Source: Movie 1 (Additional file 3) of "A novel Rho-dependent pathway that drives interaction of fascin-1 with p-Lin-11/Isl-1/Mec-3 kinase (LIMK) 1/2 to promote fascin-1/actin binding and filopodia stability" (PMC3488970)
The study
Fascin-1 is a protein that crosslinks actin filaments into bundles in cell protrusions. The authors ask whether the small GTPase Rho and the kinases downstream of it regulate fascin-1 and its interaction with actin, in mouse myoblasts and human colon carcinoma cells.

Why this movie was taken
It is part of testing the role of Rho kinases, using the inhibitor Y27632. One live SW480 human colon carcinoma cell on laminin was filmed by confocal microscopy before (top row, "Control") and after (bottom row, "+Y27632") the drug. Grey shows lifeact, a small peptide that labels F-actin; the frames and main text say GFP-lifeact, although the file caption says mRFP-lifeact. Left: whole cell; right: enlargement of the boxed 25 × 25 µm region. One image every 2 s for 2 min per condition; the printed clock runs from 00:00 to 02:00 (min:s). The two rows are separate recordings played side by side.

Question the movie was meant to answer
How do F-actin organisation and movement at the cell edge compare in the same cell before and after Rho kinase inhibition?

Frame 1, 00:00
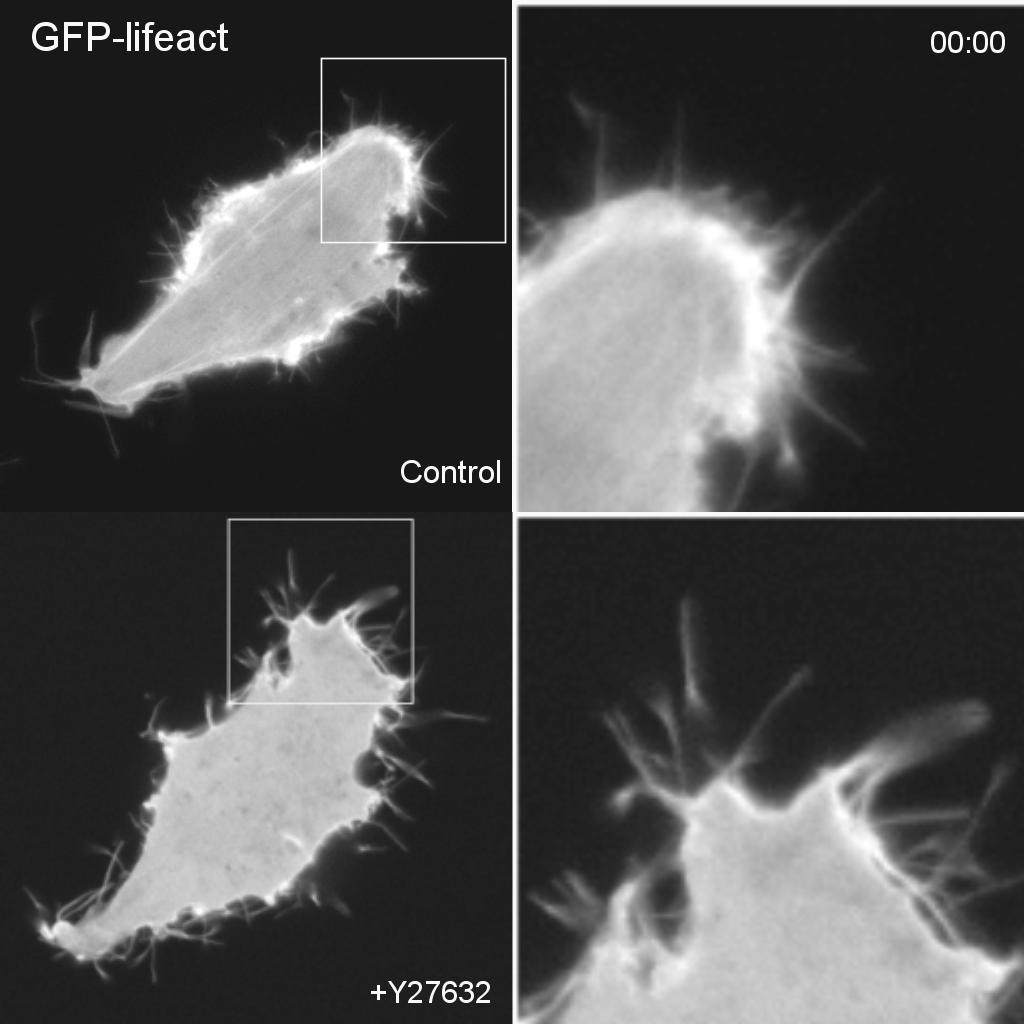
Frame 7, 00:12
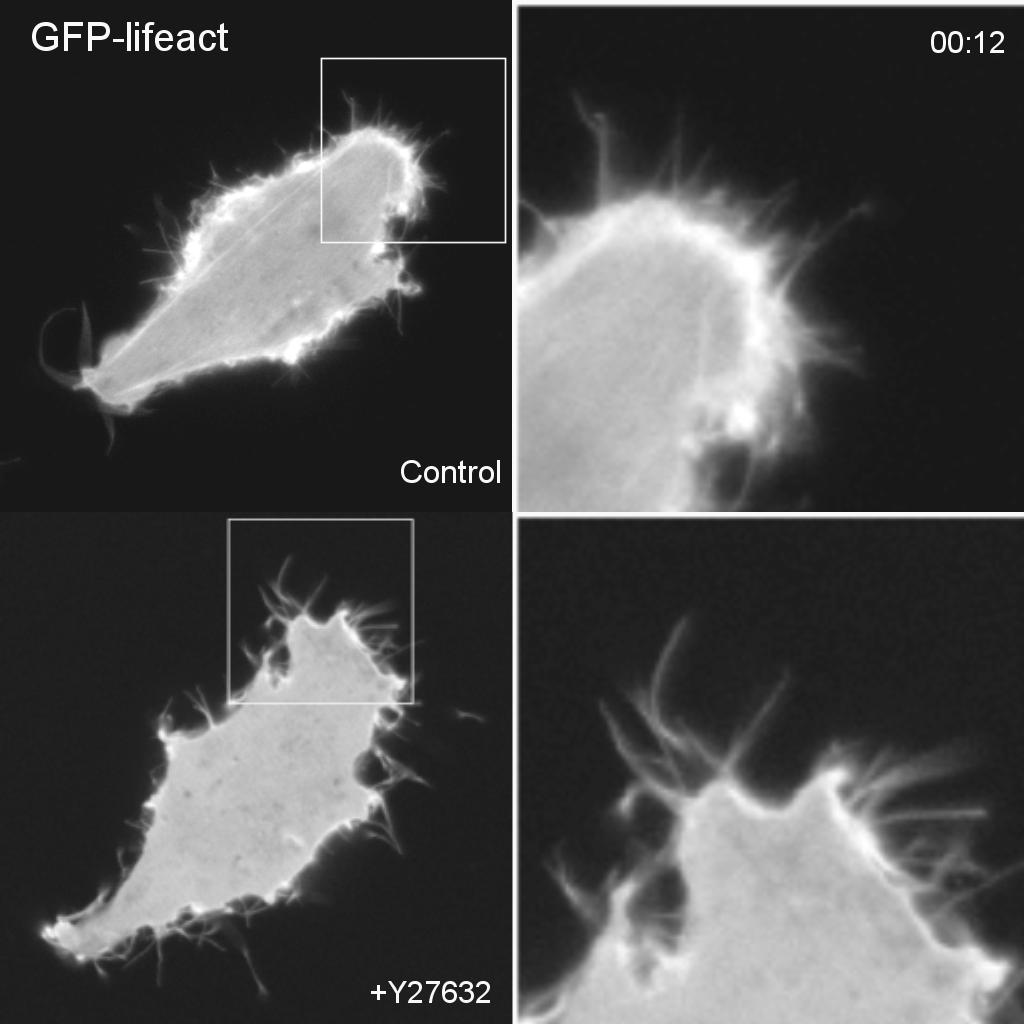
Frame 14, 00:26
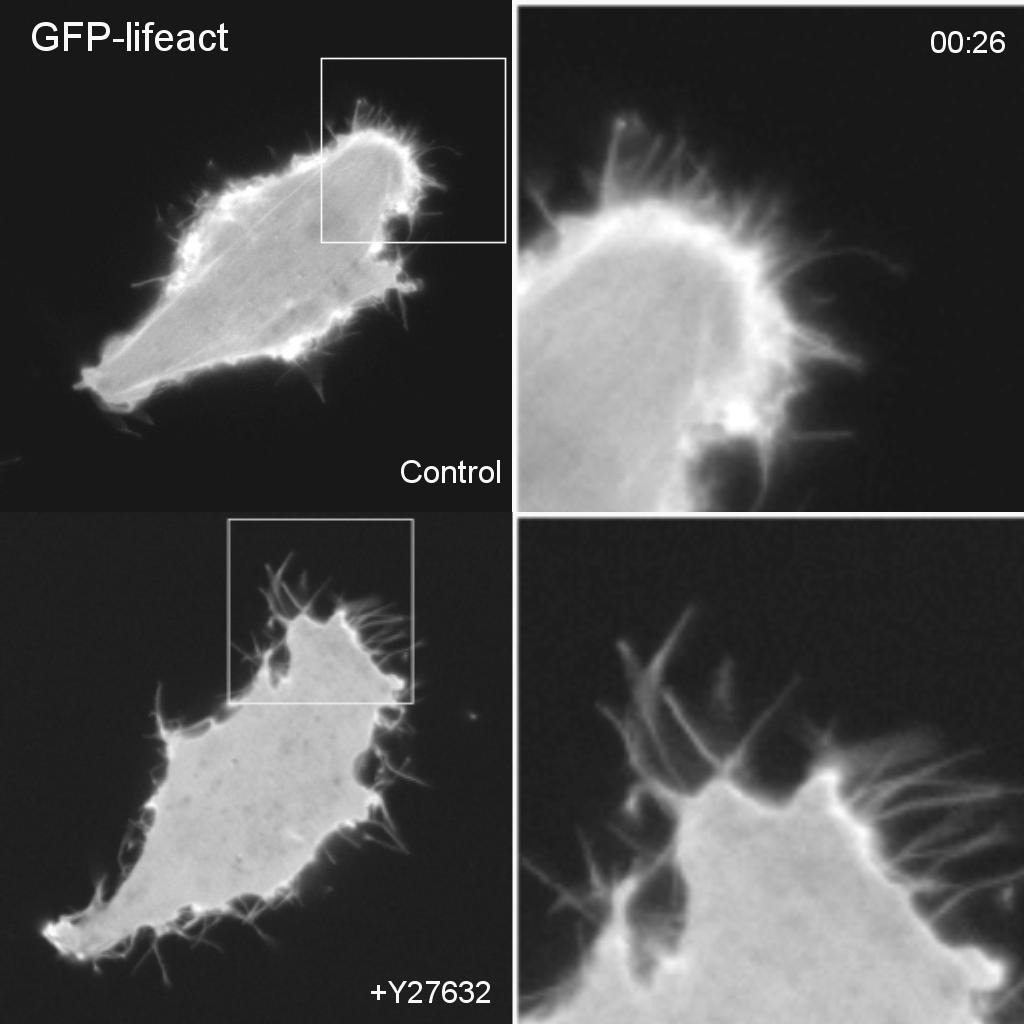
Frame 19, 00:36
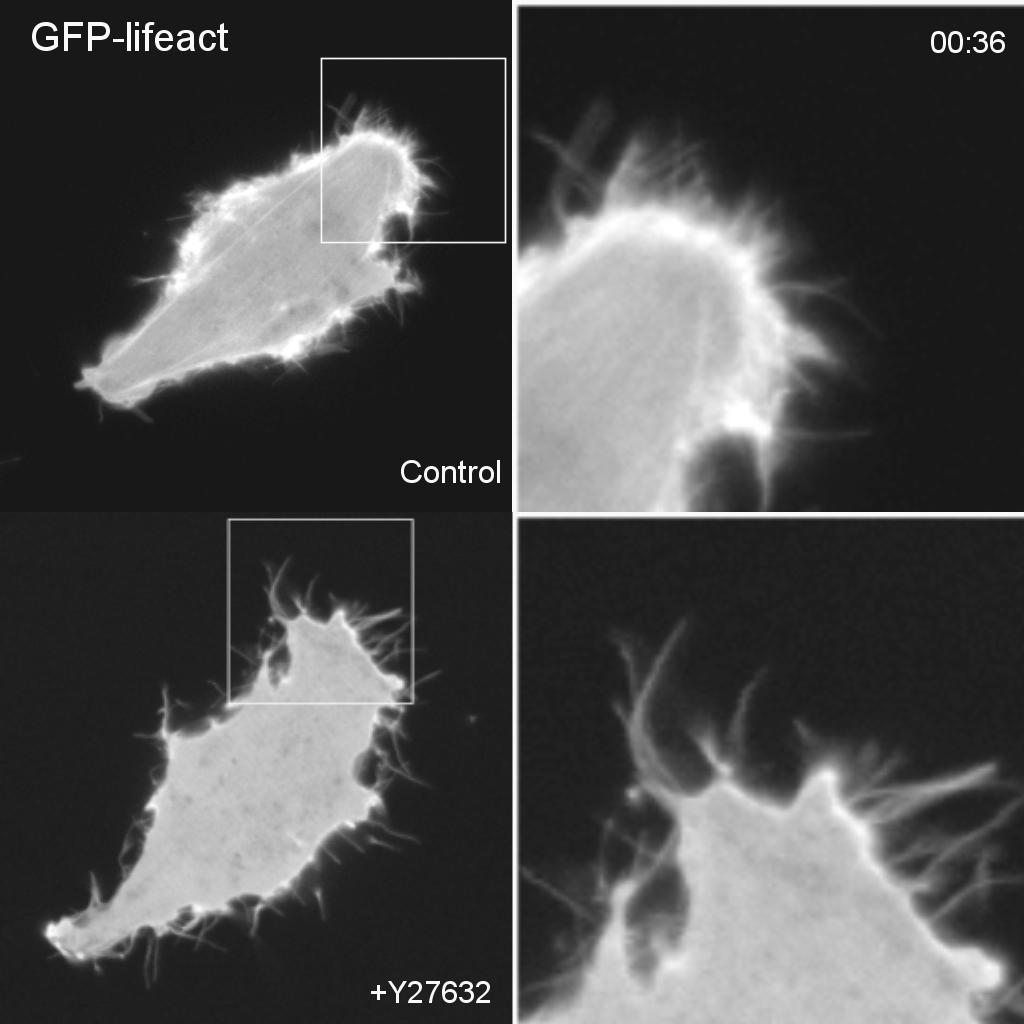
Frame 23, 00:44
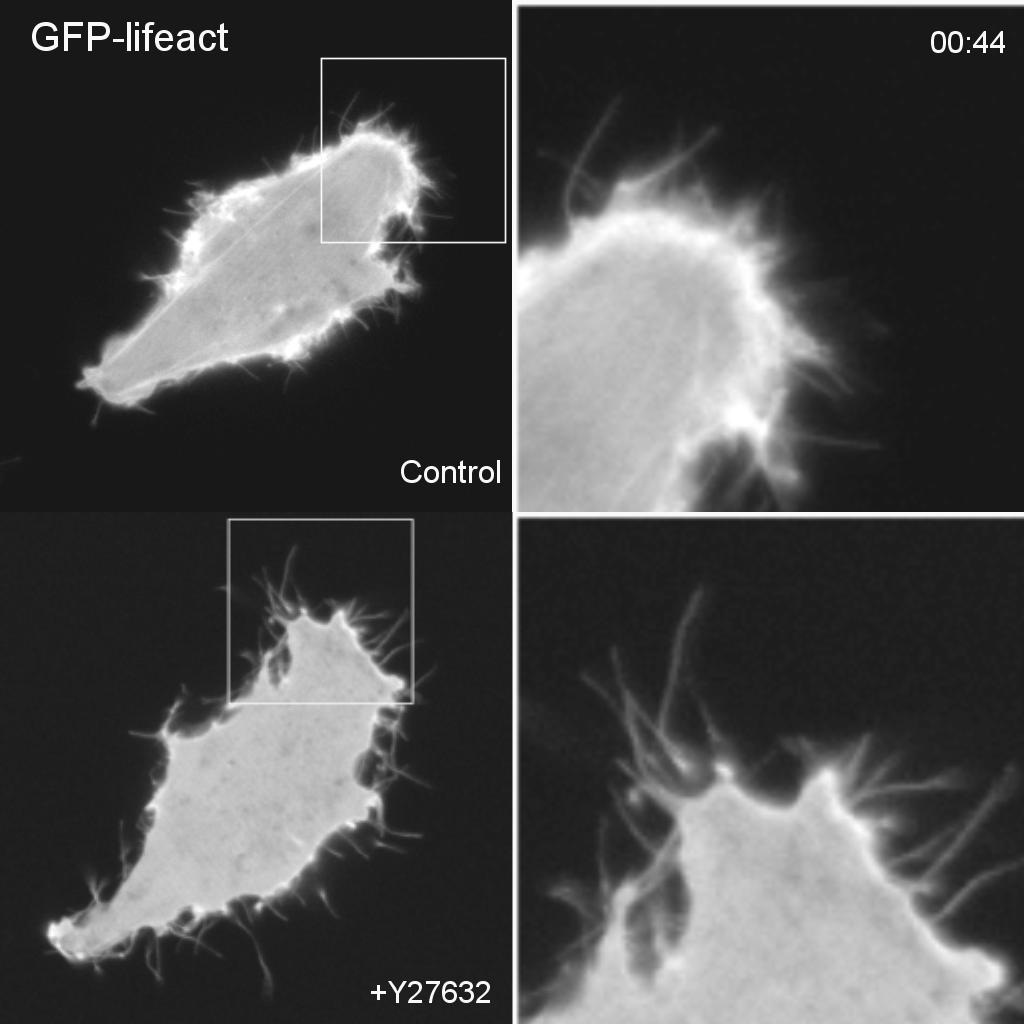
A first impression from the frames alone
The control tail loses its long filopodia, then retracts, while the ROCK-inhibited tail keeps its extent. Seen: long control tail filopodia leave view by about 00:26. The tail then narrows, mostly between 00:44 and 01:26, losing about a third of its end area (from the earlier notes). The treated tail shows no comparable withdrawal. Known: RhoA-ROCK-myosin II drives rear retraction in many migrating cells. Inference: without ROCK the tail cannot contract. The order of events also raises the possibility that losing filopodial anchorage permits retraction. A resting phase of the treated tail, or filopodia only leaving focus, could explain the same frames.

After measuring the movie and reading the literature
One cell's tail shrinks before drug, not after
In one colon cancer cell the narrow end shrank by about 37% in two minutes before Rho kinase was blocked and by 6-9% in two minutes afterwards, but this is a single cell and a second drug-treated cell had a tail that did shrink, so neither the drug nor the loss of filopodia can be named as the cause.

A crawling cell must withdraw its rear as well as push its front, and Rho kinase, through myosin, is a known driver of that withdrawal. The first reader saw the tail of an untreated colon carcinoma cell lose its filopodia and then retract, while the same cell under Y27632 kept its tail. The test that would settle the cause, many cells before drug, after drug and after washout, cannot be run here. The movie holds one cell and one pair of two-minute films.

In that cell the control retraction is real. The end loses 36-38% of its area and its tip moves back 1.4-2.0 um, while the upper-left flank advances. Drift, brightness and edge sharpness do not explain it. The treated tail changes by 6-9%, but it is not inert: it swells, then withdraws briefly as fast as the control's peak.

The order of events is weaker than described. The first filopodia are gone by about 00:28, and withdrawal quickens around then. New filopodia follow within seconds and reach 6-8 um during the fastest withdrawal. In both recordings of this cell the largest filopodial loss was followed by a fall in end area, 17% and 13%. After four comparable losses at ends of three other cells it was not. So 2 of 6 events fit, both in one cell, and one of them under the drug. The first filopodia appear to sweep freely (by eye), as free filopodia do elsewhere; whether any was attached is unknown, and some probably left focus.

The evidence on the drug is mixed. One other Y27632-treated cell has a tail that shrinks 6-25% in two minutes, and most untreated ends elsewhere are near static, which speaks against a simple rule. On the other side, no other end matches the main control's loss, and whole-outline retraction is larger in untreated S4 than in treated S5. These are different cells with different labels. I hold ordinary episode timing as the likeliest account (about 55%) and a true drug effect as a serious rival (about 35%).

The source paper uses the movie for filopodia and lamellipodia; the text and figures I inspected do not report tail withdrawal. Loss of tail retraction under the same inhibitor is published for MDA-MB-231 carcinoma cells, with related findings in monocytes.

Seen: one retraction and one before/after difference. Untested: cause. If the drug is the cause, that is already known; release by loss of filopodial anchorage is not supported.

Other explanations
1) ROCK inhibition stopped net tail retraction (about 35%). For: same cell, 1 of 1 pair; S4 v S5 arcs; published for MDA-MB-231 cells and monocytes. Against: S5 treated tail shrinks 6-25%, brief fast withdrawal in this treated tail; no vehicle or washout for this cell.
2) Losing filopodial anchorage released the tail (about 7%). For: breakpoint at 18 s near filopodium loss at 18-28 s; in both recordings of this movie the largest 20 s loss was followed by end-area loss in the next 40 s (-17% control, -13% treated). Against: by the same test, losses of at least 10 um2 in S4 (2 ends), S5 and S7 were followed by +12, -2.5, -1.9 and -1.9%, so 2 of 6 events support it, both in one cell; correlations over ends run -0.57 to +0.46 with no consistent sign (S8 filopodial signal unusable); peak withdrawal came after regrowth. The first left-hand filopodia sweep and bend (by eye); the tip tracker hops between them, so their speed is not measured. Attachment is unknown; the straight regrown filopodium could be attached while the tail withdraws.
3) Artefact of drift, bleaching, threshold or focus of the tail body (about 3%): checks argue against. Part of the filopodial loss is probably defocus.

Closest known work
Nearest: PMC7380942 (opened): in MDA-MB-231 carcinoma cells, ROCK inhibition with Y-27632 makes cells lose the ability to retract the tail. Same drug and tail outcome; differs in cell type, longer live imaging, RhoA activity measured, no filopodia sequence. What is left as new: only the order of filopodial loss and withdrawal in one SW480 end, which is not supported as a rule. PMC4848558 (opened): Y-27632 gives elongated trailing ends in monocytes. PMC8960877 (opened): free filopodia rotate, bend and buckle, resembling the sweeping seen here; no rear retraction. PMC4766498 and PMC6863396: abstracts only, Y-27632 edge responses and RhoA-ROCK1 rear retraction.

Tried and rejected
Drift, duplicated frames, bleaching, threshold choice as causes of the tail shrinkage: rejected. Lagged correlation in this movie (control r -0.48 to 0.44, treated -0.02 to 0.59) and filopodial loss v later area change over ends: no consistent sign. Automated tip speed of the first left filopodia: discarded, tracker hops. Filopodial signal in S8: unusable, halo passes the threshold. Whole-outline arcs: kept only as rough evidence, reported above because they lean against my reading. Tail position was not compared between recordings because a stage shift cannot be excluded.

